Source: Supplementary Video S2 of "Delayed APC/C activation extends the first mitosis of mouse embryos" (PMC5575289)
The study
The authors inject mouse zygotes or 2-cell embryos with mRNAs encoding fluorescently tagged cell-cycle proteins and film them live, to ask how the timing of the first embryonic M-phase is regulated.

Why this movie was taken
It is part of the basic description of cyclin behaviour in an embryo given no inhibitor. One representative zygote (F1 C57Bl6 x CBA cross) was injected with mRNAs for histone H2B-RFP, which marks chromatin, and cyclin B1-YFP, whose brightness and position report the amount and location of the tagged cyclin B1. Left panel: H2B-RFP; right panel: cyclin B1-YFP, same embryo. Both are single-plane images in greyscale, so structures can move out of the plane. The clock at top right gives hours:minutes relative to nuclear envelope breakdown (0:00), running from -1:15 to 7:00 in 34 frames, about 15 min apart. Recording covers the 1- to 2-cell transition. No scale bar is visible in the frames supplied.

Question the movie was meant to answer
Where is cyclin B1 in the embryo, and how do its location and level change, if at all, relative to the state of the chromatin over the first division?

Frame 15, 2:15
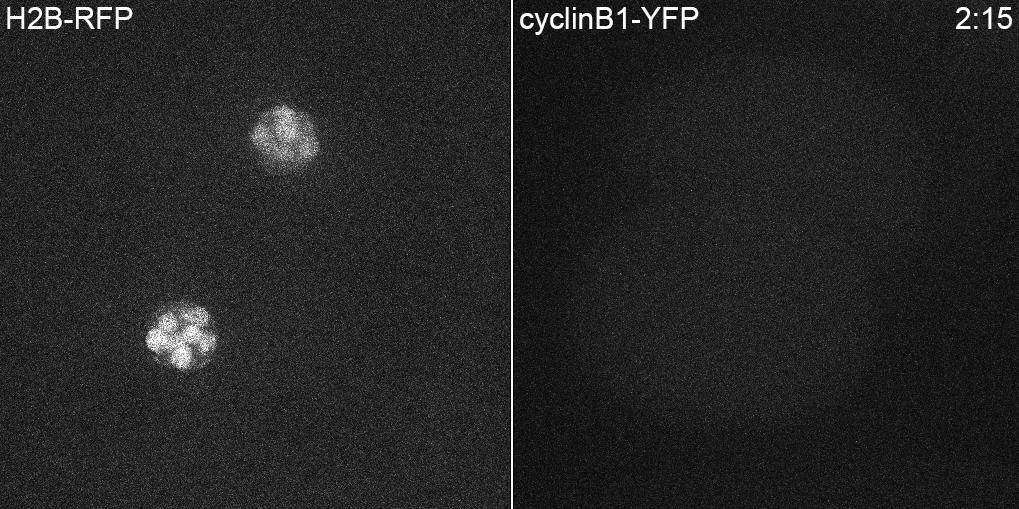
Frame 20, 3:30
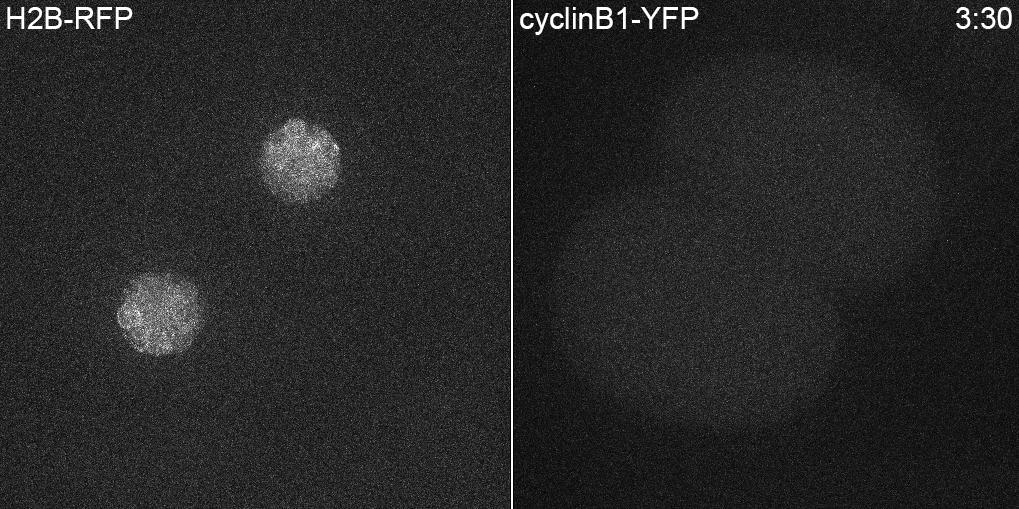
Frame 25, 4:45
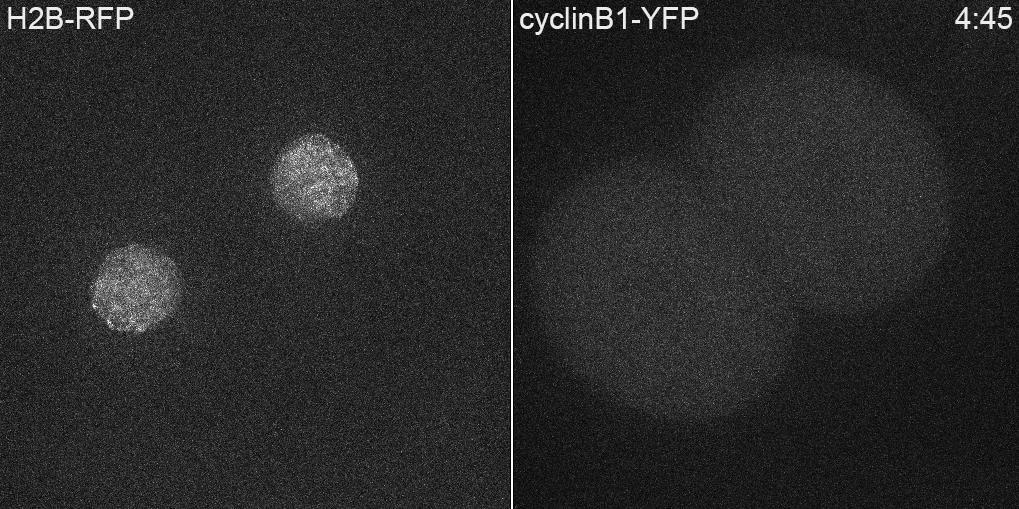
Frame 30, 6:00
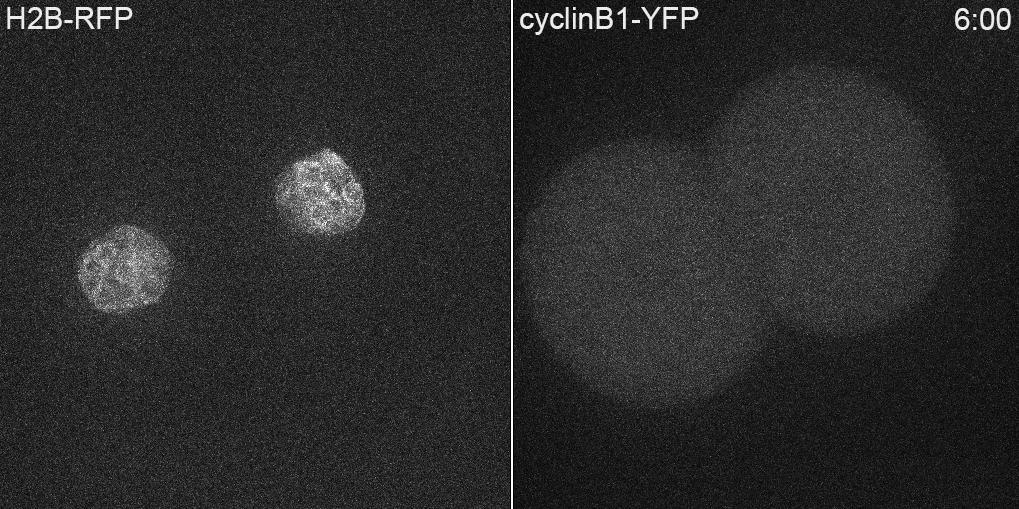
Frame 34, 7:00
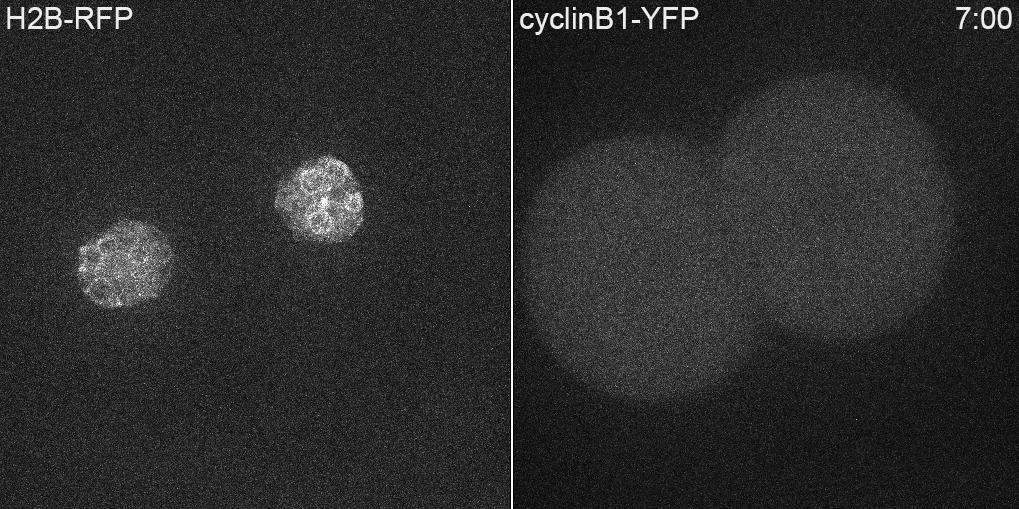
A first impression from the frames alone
Filled H2B domains in new nuclei even out, then return as hollow rings. Seen: H2B-RFP fills several rounded domains at 1:45-2:45, is nearly even by 3:15, and forms rings with darker centres, faint from 3:30 and clear by 6:15-7:00. Known: mouse embryo nuclei hold nucleolar precursor bodies rimmed by chromatin, and overexpressed H2B can collect in nucleoli in cultured cells. Inference: the same bodies may first hold surplus histone, lose it, and keep only a chromatin rim. The alternative is that the early domains are slowly decondensing chromatin and the rings assemble later. A temporary histone store in these bodies would be a notable function.

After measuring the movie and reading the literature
Tagged histone fills, then leaves, nuclear bodies
In one filmed mouse embryo, round bodies inside the two new nuclei first glow throughout with injected tagged histone and fade within about two hours, and rings of similar size are seen later; only one of seven marked bodies could be followed from filled to ring-like.

What would decide the explanation cannot be tested here: there is no DNA dye, no precursor-body marker, no H2B dose series, and only one embryo with labelled H2B. What follows separates what is seen from what is inferred.

Seen: after the first division, 2 of 2 daughter nuclei of this embryo contain rounded domains filled with H2B-RFP, which fade, and rings of similar size are seen later. In the lower nucleus the disc score is 0.87 at frame 16 against a shuffled maximum of 0.38, and it reaches its null range by frames 21-23; the ring score peaks at 0.79 at frame 32 against 0.51. The even stage is clear in only one of the two nuclei. Ring centres are significantly below nucleoplasm in 6 of 15 measurements, so many rings are bright rims around an ordinary interior. Bleaching does not explain the fading, since in-plane signal rises.

Are discs and rings the same objects? Of seven marked bodies, three could be followed for at least seven sampled frames, and all three dim at the centre. One, at the top of the upper nucleus, goes from 1.37 times nucleoplasm to 0.88 and looks like a ring at the end. Its ring is weak in numbers: single frames reach only the 62nd-88th percentile of random sites, and shifting the centre by three pixels can reverse the sign. Six of seven bodies were not followed to a ring. Continuity is therefore suggested, not established.

Inferred: the bodies are most likely nucleolus precursor bodies (about 0.65). Their estimated size matches cyclin-A2-free holes in one daughter nucleus of Video S1 and lies within the published range for early 2-cell precursor bodies, many of which carry a pericentromeric rim. Filled bodies are visible by eye in the pronuclei before envelope breakdown. The main rival, chromatin lobes that decondense while rings form later, keeps about 0.25.

Untested: why the histone enters or leaves, whether it is surplus, and whether native histone does the same. A storage function is not shown.

The source paper does not report this. Its Fig. 1b shows lobed, then textured nuclei without comment; Figs 2-4 and the supplement do not analyse H2B-RFP. The nearest opened paper, PMC6165600, shows tagged H2B collecting in nucleoli of cultured human cells and declining over days, and proposes a sink for excess histone. What is left as new is the hours-long timing after the first cleavage in one mouse embryo, in probable precursor bodies. I rate it a new case of a known kind.

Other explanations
1. Early domains are incompletely decondensed chromatin lobes and rings assemble later or elsewhere: about 0.25. For: lobes emerge from the telophase mass; 6 of 7 bodies were not followed to a ring. Against: one body appears to hollow out in place, and filled bodies occur in late pronuclei. Frames 13-14 may mix both. Untested without a DNA dye.
2. Chromatin caps above or below NPBs, resolved as rims by a focus change: about 0.08. For: single plane, brightness jumps. Against: discs persist over several frames in both nuclei. Untested without the z-stack.
3. Bleaching, saturation or display scaling: about 0.02. Against: a check.
4. A physiological histone store in NPBs is a narrower form of the best reading, about 0.1; injected tagged histone cannot show it.

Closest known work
Nearest: PMC6165600 (opened). H2B-ECFP collects in nucleoli of cultured human cells, depends on nucleolin and rRNA, declines over 24-72 h; nucleoli are proposed as a sink for excess H2B. It cites Musinova 2011 (not opened) for transient nucleolar H2B that then disperses. Same: tagged H2B enters and leaves. What is left as new: timing of hours after the first embryonic division, in probable NPBs, and the later rings in the same nuclei.
PMC3517311 (opened): NPB number, size and pericentromeric rims in early 2-cell embryos; explains the rings; no filled histone stage in the passages read. PMC7348780 (opened): reviews these rings. PMC6101414 (opened): H2B-mCherry with EGFP-NPM2 in pronuclei; filling not described in passages read. PMC5440048 and PMC8194155 (opened): FRAP of tagged H2B in embryos; filling not described in passages read, images not viewed. PMC11065130 (opened): NPB review; no histone store found in passages read.

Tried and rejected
Automatic centre refinement pulled centres to bright pixels and was replaced by hand-read centres; in a check it gave no hollowing of U_top at frames 23-24 (centre 1.17, 1.14), so the result depends on centring. One template run gave no output, rerun as a check. S1 segmentation in a check locked onto non-nuclear pixels in 5 of 6 frames and was discarded. Cyclin B1-YFP in S2 is too dim to show NPB outlines in daughter nuclei. Pooling of late versus early frames for U_top is post hoc and not used as proof.

